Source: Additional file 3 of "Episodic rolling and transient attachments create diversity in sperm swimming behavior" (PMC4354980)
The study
The authors use high-speed imaging of mouse sperm in shallow chambers to record the flagellar waveform, the orientation of the head and the swimming path together, and ask what determines how sperm swim.

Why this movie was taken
It shows one whole field of view rather than a single tracked cell. Sperm are from the cauda epididymis and vas deferens of C57BL/6J mice, with no stimulus applied during recording, in HSB medium (HEPES-buffered saline with 15 mM bicarbonate, the paper's medium for activated sperm, plus BSA). Single panel, phase contrast, 10x objective, no fluorescent marker. The chamber is shallow (20 µm; a 10 µm type was also used in the study), and images are two-dimensional projections of three-dimensional movement. Sampled at 50 frames per second (20 ms apart); printed clock 0.00 to 3.96 s. The paper gives the field as about 240 × 350 µm; no scale bar is visible in the frames shown, and the exact scale of this file is unsure.

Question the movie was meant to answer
How does each sperm in a single field behave, and does its behavior change over time?

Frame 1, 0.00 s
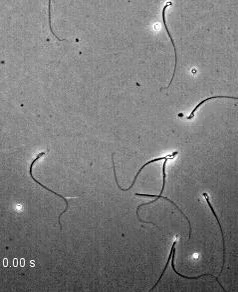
Each mouse sperm here is a self-propelled cell: a hooked head carrying the DNA, then a long flagellum whose mitochondria-wrapped midpiece, thicker and darker in phase contrast, leads into a tapering principal piece. In sperm generally, axonemal dyneins burn ATP to slide microtubule doublets, and alternating activity on the two sides sends bends toward the tip, pushing the cell head-first. Bicarbonate raises cAMP through soluble adenylyl cyclase and speeds the beat, while calcium entry, mainly through CatSper, can make bends deeper and more asymmetric. Because the hook marks one side of the head, bends can be classed as pro-hook or anti-hook, and a head flip can reveal rolling. The experiment asks how each cell combines waveform, roll and path without an added stimulus.

The cells already hold varied shapes. Some flagella carry opposing bends in an S, as expected of a travelling wave, whereas others show mainly one broad arc. Two flagella converge on apparently joined heads near the centre. Two more cells overlap lower down, but one frame cannot show whether they touch. Crossing the central pair, one flagellum has a blunt, thick end and no visible head, so it is probably decapitated. One still frame cannot show which flagella are beating.

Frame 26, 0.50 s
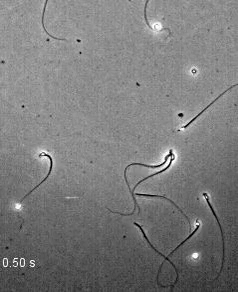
Dynein-driven bending is active in most cells, but only some turn it into travel. The sperm leaving past the upper edge advances more than half a tail length in half a second, so its thrust is well used. The left sperm swings its tail widely while its head stays almost in place, so the head is probably held to the glass; loosely tethered mouse sperm pivot about the attachment point in this way (PMC6023239). At about 0.30 s its flagellum straightens and its head brightens; before this its deep anterior bend bows to one side, and afterwards to the other, so the head has probably rolled onto its other face while still held.

The central pair remains joined at the heads. Both flagella carry changing bends and point the same general way, sometimes side by side, yet there is almost no net movement. Their heads are therefore probably attached to the glass as well.

The two lower cells move apart, so they are not joined. One has a hooked head; the other's blunt front shows no head, yet it bends and advances. If it is truly headless, its axoneme is beating without one. By contrast, the central headless flagellum and the intact sperm at far right keep fixed curves, so lacking a head does not by itself explain immotility.

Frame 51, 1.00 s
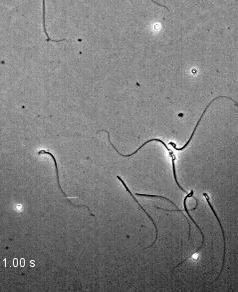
Attachment of the head, rather than lack of beating, now decides which cells travel. The two flagella that lay side by side at 0.50 s swing apart around the joined heads in opposite rotational senses, each at roughly 120–130° per second, until they extend in nearly opposite directions. One, beating about 11 times per second, carries a small swelling, probably a cytoplasmic droplet, that lets it be followed. The heads barely shift with the flagella parallel or splayed, so cancelling pushes are not needed to explain their stillness; the heads are probably stuck to the glass and act as a pivot. The left sperm also swings round its nearly fixed head, at about 80° per second, which fits an asymmetric beat turning a tethered cell.

The blunt-ended cell keeps looking headless as it advances by over half its length, which strengthens the view that an axoneme can beat and propel without a head. The nearby hooked sperm also advances, swings its head against or over the immotile far-right sperm, then swings away; that cell keeps its curve, so it is probably stuck as well as inactive.

The sperm at the right edge throws deep anterior bends to alternate sides, so its head swings widely for modest progress, ending beside the joined heads. Such deep bends could reflect calcium entry, but nothing here measures it.

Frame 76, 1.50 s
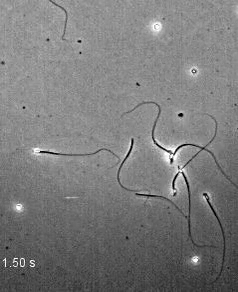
The left sperm keeps turning round its held head: its body, which pointed diagonally at 1.00 s, lies about 60° further round by 1.50 s, a swing of roughly 100° per second in the same sense. At 1.50 s the flagellum is nearly straight and the head abruptly bright, as when a mouse sperm passes edge-on between its two cheeks (PMC6023239), so another roll is probably starting.

The hooked sperm stops for a time: from about 1.04 to 1.20 s its flagellum is nearly straight, its head narrow and very bright, and it hardly moves. It then bends again and swims on, so this was a brief hold, perhaps with the head edge-on or lightly attached. The sperm from the right edge shows that contact need not become attachment: its head curls over the joined pair, then the cell swims past, covering about half its length. By 1.50 s the two cells' anterior parts cross, probably at different depths.

The joined pair's flagella go on pivoting in opposite senses, now about a quarter turn beyond their 1.00 s directions or nearly so, while the heads stay put. That fits two independently turning motors better than a rigid bond. The blunt-ended cell advances by about half its length, still headless, and the two immotile cells do not change shape.

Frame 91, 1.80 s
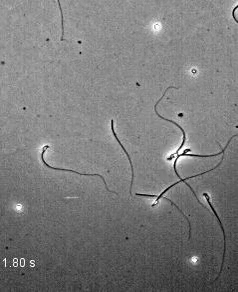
The left sperm reverses its turning. After the bright, straight moment at 1.50 s, its deep anterior bend forms on the opposite side by 1.56 s and its body begins to swing back round the held head, at about 90° per second. A half roll explains both changes: the same asymmetric beat, seen and pressed to the glass from the other face, turns the cell the other way. Non-rolling mouse sperm circle in a sense linked to which cheek faces down (PMC6023239).

The two sperm that crossed now separate, showing that their contact was transient and supporting overlap at different depths rather than adhesion. The sperm from the right edge advances with deep anterior bends until its head lies over the immotile headless flagellum, which does not respond. The hooked sperm swims on to the joined pair, where its head bends over their heads; whether it attaches or simply passes cannot yet be told.

Within the joined pair, the upper flagellum, the one with the swelling, reverses its anterior bend about every 0.05 s, roughly 11 beats per second, while the other beats more slowly. The blunt-ended cell covers about a third of its length, still with no visible head. The tail at the upper edge, present since the start, beats while its tip stays in place, so the tip is probably stuck. At the upper right, a strongly curved flagellum enters the field.

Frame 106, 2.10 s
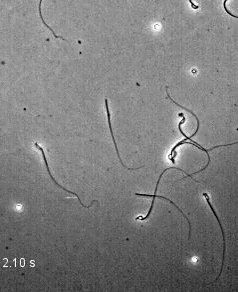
The hooked sperm passes the joined pair without attaching to it: its head slides off their heads and moves on by about a third of its length, settling the question left at 1.80 s. By 2.06 s its head meets a dark particle that has lain fixed on the glass since the start, and it is still there at 2.10 s. Contact alone does not bind these heads, so attachment probably needs a particular site or sticky surface.

The pair stays put while its flagella, still pivoting in opposite senses, converge from the two sides and end up partly side by side. The upper one keeps beating near 11 times per second and the other nearer 8, so they are not synchronised. The left sperm goes on swinging back round its held head, confirming that the reversal of turning at 1.50 s lasts.

The sperm that came from the right edge passes over the immotile headless flagellum. Its anterior bend goes one way, the other and back in roughly 0.14 s, a slower, deeper beat that whips the head widely for little advance.

A hooked head swings into view at the upper right, confirming that the curved flagellum belongs to an intact, vigorously bending sperm. The blunt-ended cell gains about a quarter of its length. The upper-edge tail still beats with its tip fixed.

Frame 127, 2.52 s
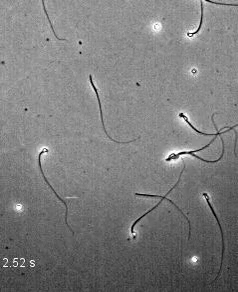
The hooked sperm switches from travelling to beating on the spot. For 0.42 s its head stays against the dark particle beyond the joined pair, while the midpiece swings side to side about 7 times per second and the body swings from trailing behind to lying across the field. Its motor clearly still runs, so progress has probably ended because the head has attached to the particle or the glass there. The particle wobbles and sometimes disappears beside the pale head, so it probably moves with the head; for the same reason the dark end of the head cannot simply be read as the hook. Drag from crossing the pair's flagella is less likely, because the head itself is the pivot.

The joined pair's two flagella swing past each other: they lie side by side for much of this interval, and by about 2.48 s the one with the swelling has moved to the lower side. Since the heads stay put even when both flagella push the same way, they are probably anchored to the glass.

The left sperm's backward turning slows, its head still in place. The blunt-ended cell, still headless, gains about a third of its length, whereas the sperm beyond the immotile flagellum gains about a fifth, with deep anterior bends swinging its head widely. The upper-right sperm swims further in. Both immotile cells keep their curves.

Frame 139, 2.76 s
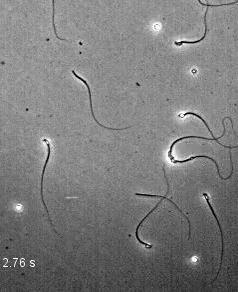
The left sperm changes state after more than two seconds at one spot. From about 2.62 to 2.74 s its flagellum is nearly straight and its head narrow and very bright, as expected of a head turned edge-on; by 2.76 s it bends again. Its head has moved forward by about a tenth of its length, so the roll may be loosening the tether.

The joined pair's midpieces bow apart into an open loop and then flare from heads lying side by side, reversing together in near mirror image roughly every 0.1 s. Such opposed bends cancel sideways thrust, but the heads also stayed put when the flagella lay parallel, so anchoring to the glass remains the better explanation.

The hooked sperm beyond them still pivots on a fixed head, which supports sticking. Its head looks pale and oval when the midpiece bends one way and darker when it bends the other, so the beat probably rocks head and particle together rather than rolling the cell continuously.

The blunt-ended cell, through a deep anterior bend, gains about a fifth of its length. The sperm beyond the immotile flagellum moves by about as much, largely sideways, and repeats its shape after about 0.16 s. The upper-right sperm swims further in, while both immotile cells keep their curves.

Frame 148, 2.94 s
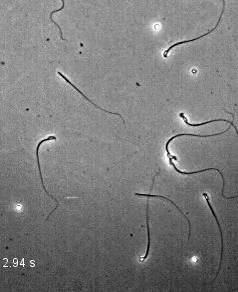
The left sperm comes free. Its head sweeps about a fifth of its length to either side and by 2.90 s also lies about a fifth of its length ahead of the spot it had occupied since the start. The earlier stillness was therefore a temporary attachment, and release follows the bright, straight episode just before.

The sperm beyond the immotile flagellum changes its waveform. After a deep midpiece swing, its midpiece stays nearly straight for at least 0.14 s with the head angled one way, while bending continues toward the tail tip. The head becomes narrow and bright from about 2.88 s, so part of this quiet phase may be a roll seen edge-on; weakened anterior beating is the alternative, and its cause is not measured. It still gains about a seventh of its length.

The joined pair goes from bowed to flared and back in about 0.16 s, roughly six cycles per second and below the earlier ten, still without travel. The hooked sperm's head stays put and again turns dark or pale with bend direction, supporting rocking. The blunt-ended and upper-right cells advance through anterior bends, each repeating in roughly 0.12–0.14 s. The immotile cells remain unchanged.

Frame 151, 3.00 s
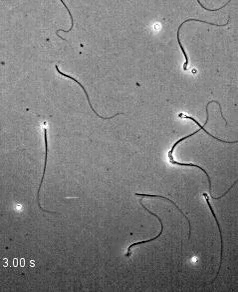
The sperm beyond the immotile flagellum starts deep anterior bending again, so its quiet spell was a pause rather than a lasting loss of beat. Within 0.04 s its near-straight midpiece curls into a tight bend that swings the head sideways, and by 3.00 s this bend has moved tailward into an S. Such tipward travel fits dynein-driven sliding being passed along the axoneme; what released the pause is unknown.

The upper-right sperm does the same: its head whips one way and back as the bend moves down the flagellum. The blunt-ended cell also passes a bend tailward, but gains less than a tenth of its length. The left sperm, now free, straightens and advances its head by about a sixth of its length; the head goes from a dark hook to a narrow, bright end-on profile, consistent with roll.

The joined pair goes from bowed to flared and begins bowing again in 0.06 s, faster than the last cycle, so its rhythm is irregular. The hooked sperm still pivots on a fixed head. Another flagellum, probably a new cell's, dips in at the upper edge.

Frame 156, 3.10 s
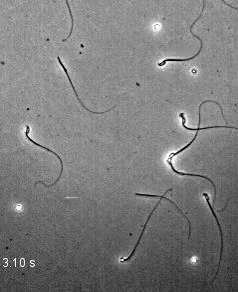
The left sperm, now free of its attachment, makes its clearest power stroke. From a nearly straight flagellum, a tight midpiece bend forms within about 0.04 s, swings the head sideways by roughly a fifth of a cell length, then travels tailward to leave an S. The head ends well to the side but hardly further forward, so this stroke yields little progress. The upper-right sperm also whips its head aside as a deep anterior bend runs down its tail.

The sperm beyond the immotile flagellum does the opposite: its bends pass off the tail and leave it almost straight by 3.10 s, with a bright, narrow head at 3.08 s that suggests it is edge-on, perhaps mid-roll. Its return bend is shallow, so its beat remains uneven; whether this is another pause is unclear.

The joined pair bows, flares and starts bowing again, almost recovering its shape in 0.1 s, near its earlier ten cycles per second, without travelling. The hooked sperm reverses its midpiece around a fixed head, which turns from pale oval to dark; the attached particle contributes to the dark profile, but the change still favours rocking. The blunt-ended cell gains about a tenth of its length.

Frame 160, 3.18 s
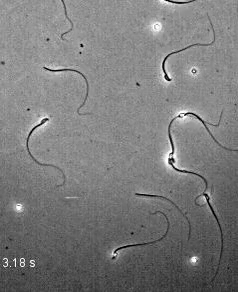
The lower sperm beyond the immotile flagellum resumes its beat, so its near-straight shape was at most a brief lull. A tight midpiece bend forms by 3.14 s and then passes tailward, drawing the tail clear of the immotile flagellum with little forward gain by the head.

The left and upper-right sperm make return strokes: each straightens by 3.14 s, then curls its midpiece the opposite way within 0.04 s. Both heads turn from narrow and bright to a dark hook as they swing. Mouse sperm heads brighten as the cell rolls from one cheek to the other (PMC6023239), so these cells are probably rolling between strokes. The change in bend side may then partly reflect which face of the cell is seen, and need not be dynein activity switching sides alone.

In the joined pair, the lower flagellum nearly repeats its shape in 0.08 s while the upper does not, so their near mirror-image beating is not locked; the heads stay put. The upper flagellum sweeps across the pivoting hooked sperm without visibly shifting its head. The blunt-ended cell passes a deep bend tailward as its front swings aside. A midpiece, probably the new cell's, appears at the upper edge.

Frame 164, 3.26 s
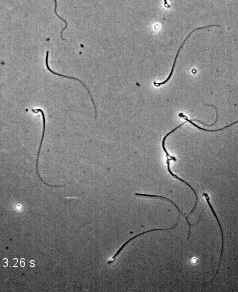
The free cells reverse their anterior bends again, mostly swinging their heads rather than gaining distance. The upper-right sperm straightens by 3.24 s, with a narrow bright head, then curls its front the opposite way within 0.02 s, so it has probably rolled again between deep bends. Its deep bends now fall to alternate sides about 0.1 s apart. The left sperm's head swings about a sixth of a cell length; its new tight bend stays close to the head for about 0.04 s while the tail keeps changing. The blunt-ended cell also reverses and edges forward.

The joined heads stay put but splay, one turning sideways, supporting a flexible junction. The hooked sperm reverses its midpiece around a fixed head, still favouring sticking.

The lower sperm straightens its front, gaining under a tenth of its length, and its tail bend again crosses the unresponsive immotile flagellum. A head appears at the upper edge, confirming that the midpiece there belongs to an intact sperm.

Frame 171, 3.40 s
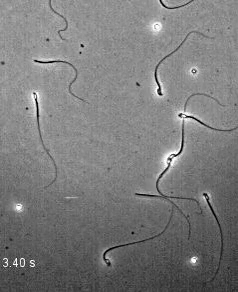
The left sperm's held bend relaxes into a straight flagellum by 3.30 s, with a bright, narrow head, re-forms on the same projected side by 3.32 s, then reverses. The head advances about a sixth of a cell length overall, as expected now that it is free. Two same-side bends without a visible opposite one between could mean that dynein activity does not alternate evenly, or that the cell rolled while straight and the next bend appears on the same side; a projection cannot separate these.

The lower sperm holds its front almost straight until about 3.32 s, its head bright and narrow from 3.28 s, while its tail keeps bending; it then curls its midpiece tightly by 3.36 s. Such pauses now recur, with little progress, and again coincide with an edge-on head. The upper-right and blunt-ended cells also reverse their fronts, mostly swinging sideways.

The joined pair regains its shape in 0.10 s, with both flagella and the splayed heads repeating together: about ten cycles per second, so the two beats are, for now, well coordinated. The hooked sperm keeps beating around its fixed head, while the immotile cells stay unchanged.

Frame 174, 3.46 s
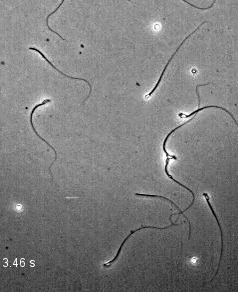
The free sperm run their strokes on independent timing. The left flagellum is almost straight at 3.42 s, then curls tightly behind the head within 0.02 s. By 3.46 s that bend has widened down the midpiece and swung the head sideways by about a sixth of a cell length. The upper-right sperm shows the opposite phase: after a sharp bend at the neck, its flagellum is nearly straight and its head narrow and bright by 3.46 s. Brief straightness is therefore probably part of the beat in these cells, passed as the head rolls through edge-on, not proof of a pause.

The lower sperm's tight midpiece bend barely changes until 3.42 s, then passes tailward as its head turns from dark to pale, with little progress. This hold-then-release pattern could reflect uneven switching of dynein activity, though nothing here reports it.

In the joined pair, the lower flagellum sends a bend tailward while an opposite one forms behind its head. The heads splay again, one turning sideways, yet stay together. The hooked sperm still pivots on its head, and the blunt-ended cell mainly swings its front sideways.

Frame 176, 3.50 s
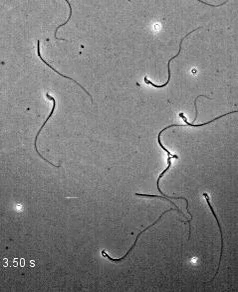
All five free or head-anchored cells switch their anterior bend within about 0.04 s. In an anchored cell this fits dynein activity passing to the opposite side of the axoneme; in free cells a half roll can add to the change of side. The upper-right sperm goes from nearly straight to a deep U: the bend starts at the neck by 3.48 s and then runs down the midpiece, swinging the head sideways as it turns from a pale round profile to a dark hook. That supports brief straightness being a normal phase of its beat. The lower sperm also curls the opposite way with no hold, so its pauses are intermittent. The left sperm and the blunt-ended cell reverse too, with mostly sideways motion. The hooked sperm flips its midpiece around a fixed head, pale oval to dark, again favouring rocking, although the attached particle adds to the dark profile.

In the joined pair, both flagella bow to the same side and pass their bends away from the heads, which stay put. The swelling, probably a retained cytoplasmic droplet, still moves with the lower flagellum, so it is the same cell as before. The immotile cells keep their curves.

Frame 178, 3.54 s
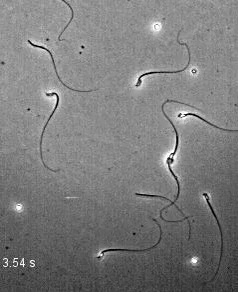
The upper-right and lower sperm show how one bend gives way to the next: as the old bend passes tailward, the anterior flagellum straightens by 3.52 s and an opposite bend begins at the neck by 3.54 s. In each, the old bend shifts by roughly a third of the flagellum in 0.04 s, fitting the earlier 0.12–0.16 s cycles. Dynein activity has probably switched sides near the neck while sliding continues farther back. Their heads gain little; their similar phase is probably chance, since their timing differed earlier.

The joined pair reverses together, both midpieces now bowing the other way, about half of a ten-per-second cycle. The splayed heads fold back together without shifting, supporting a flexible hinge. The upper flagellum sweeps past the hooked sperm, whose midpiece reverses around its still-fixed head.

The left sperm only tightens its neck bend, and the blunt-ended cell swings its front sideways; the immotile cells stay unchanged.

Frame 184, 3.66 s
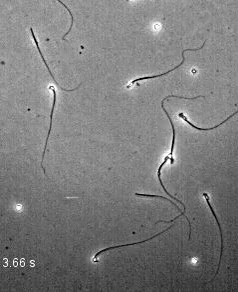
The left and lower sperm repeat a bend on the same projected side without a visible opposite stroke between. Each holds its neck bend, for about 0.02 s in the left cell and 0.06 s in the lower, then straightens (by 3.62 and 3.64 s) and curls weakly the same way again by 3.66 s. Both heads are bright and narrow while the flagellum is straight, so each has probably turned edge-on. Uneven dynein activity could give such one-sided bending, but a roll or partial roll between strokes could too. Each gains less than a tenth of a length. The upper-right sperm bends shallowly to either side, nearly completing a cycle in 0.12 s and gaining about a tenth.

The joined pair nearly regains its shape in 0.10 s, its heads splaying and refolding together. Its upper flagellum sweeps over the hooked sperm's head without shifting it; that midpiece reverses and the head turns from pale to dark, supporting a fixed, rocking head.

The blunt-ended cell straightens its front and edges forward. A head dips in again at the upper edge, probably the same cell's, while the neighbouring upper-edge tail scarcely changes shape.

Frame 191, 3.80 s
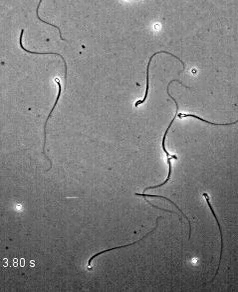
The left and lower sperm return to two-sided bending after their repeated same-side strokes. Each forms an opposite bend by 3.72 s and swings back by 3.80 s, a cycle of roughly 0.14 s, but gains less than a tenth of its length.

The upper-right sperm now pauses instead. Its front stays almost straight through 3.72 s with its head brightest near 3.70 s. By 3.76 s a deep bend has formed on the side opposite to its last deep bend at 3.50 s, swinging the head aside as a dark hook, and it then runs tailward. This straight phase outlasts earlier ones, yet it has the same ingredients, an edge-on head and then a bend on the other side, so it is probably a slow half roll; its cause is unmeasured.

The hooked sperm repeats its fixed-head beat in about 0.12 s. In the joined pair, the upper flagellum and splaying heads recur in 0.10 s, while the lower flagellum bends more deeply than before, so their coordination is imperfect. The blunt-ended cell alternates its front bend with mostly sideways motion. The upper-edge tail reverses its curve by 3.80 s, its tip still in place, so its near-stillness was temporary.

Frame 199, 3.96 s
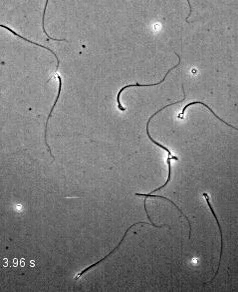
The field ends with each cell keeping its own mode of motility. At the upper edge, one sperm shows bend travel clearly: the visible arc moves along from thick midpiece to thin tail tip within about 0.14 s, as expected when dynein-driven sliding propagates tailward.

The upper-right sperm curls deeply to one side by 3.86 s, straightens by 3.92 s and curls to the other by 3.96 s. Its opposite deep bends come about 0.10 s apart, with a straight phase between, which fits continued rolling. It gains about a seventh of its length, and the lower sperm gains similarly after its neck bend passes back, with only a weak opposite bend. The left sperm alternates but barely advances in this interval. The blunt-ended cell, still headless, gains about a quarter of its length and reaches the left edge.

The hooked sperm repeats its fixed-head beat in 0.12 s, and the joined heads fold and splay in 0.10–0.12 s without travelling; both immotile cells stay unchanged. Over four seconds, attachment probably limits travel more than loss of beating in these two cases, while waveform varies within single free cells.

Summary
Mouse sperm motility here depends on dynein-driven bends, on whether the head is attached, and on whether the cell rolls. Attachment comes and goes. The left sperm is held by its head for about 2.7 s, beating near 8 times per second, comparable with 8 Hz in wild-type mouse sperm elsewhere (PMC4298566), while its body swings round the head at 80–100° per second. At 1.50 s its head flashes bright and its deep bend changes side; turning then reverses. After a second bright, straight episode (2.62–2.74 s) it comes free and advances by about two-thirds of its length by 3.96 s. The hooked sperm does the opposite: it swims past the joined pair, then beats about 7 times per second on a fixed head from 2.06 s.

The joined pair never travels. Its flagella swing round the heads in opposite senses, cross near 2.4 s and continue, one beating about 11 times per second and the other about 8–10. The heads stay put whether the flagella are parallel or opposed, so they are probably anchored to the glass. Free cells swing to alternate sides, with straight, bright-headed moments between that probably mark rolls. Two cells never bend.

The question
The movie answers this well for single cells over four seconds. Behaviour differs between cells: some travel, some beat in place, and two are immotile (all frames). It also changes within cells. The left sperm reverses its turning (1.50 s) and then detaches (2.7–2.9 s); the hooked sperm pauses (1.04–1.20 s), swims on and attaches (2.06 s); the lower and upper-right sperm pause straight and resume (2.80–2.94, 3.26–3.34 and 3.62–3.72 s). The blunt-ended cell keeps travelling throughout. The movie does not give causes, and four seconds cannot show whether changes recur. Roll is inferred from head brightness and shape in projection, each beat spans only 5–8 frames, and some cells are seen briefly.

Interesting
1. Rolling may link turning and release. The left sperm's turning reverses with its head flash, and release follows another. In other mouse sperm such flashes accompany rolls between cheeks, and a non-rolling cell circles (PMC6023239). I am fairly confident of the reversal, less that rolling causes release. Test by imaging many tethered cells in three dimensions and timing rolls against detachment.

2. Attachment seems local. The hooked sperm's head stops at a particle already present at 0.00 s, and the upper-edge tail beats with its tip fixed. Debris or sticky glass may capture cells; the particle also confuses that head's dark profile. Moderately sure. Test with filtered medium, coated glass and focal sectioning.

3. The blunt-ended cell, apparently headless, covers over three lengths and from 2.10 to 3.96 s outpaces the left and lower sperm. An axoneme may therefore propel well without a head. I am confident of its travel, less of the missing head. DNA staining and comparison with intact sperm would test this.

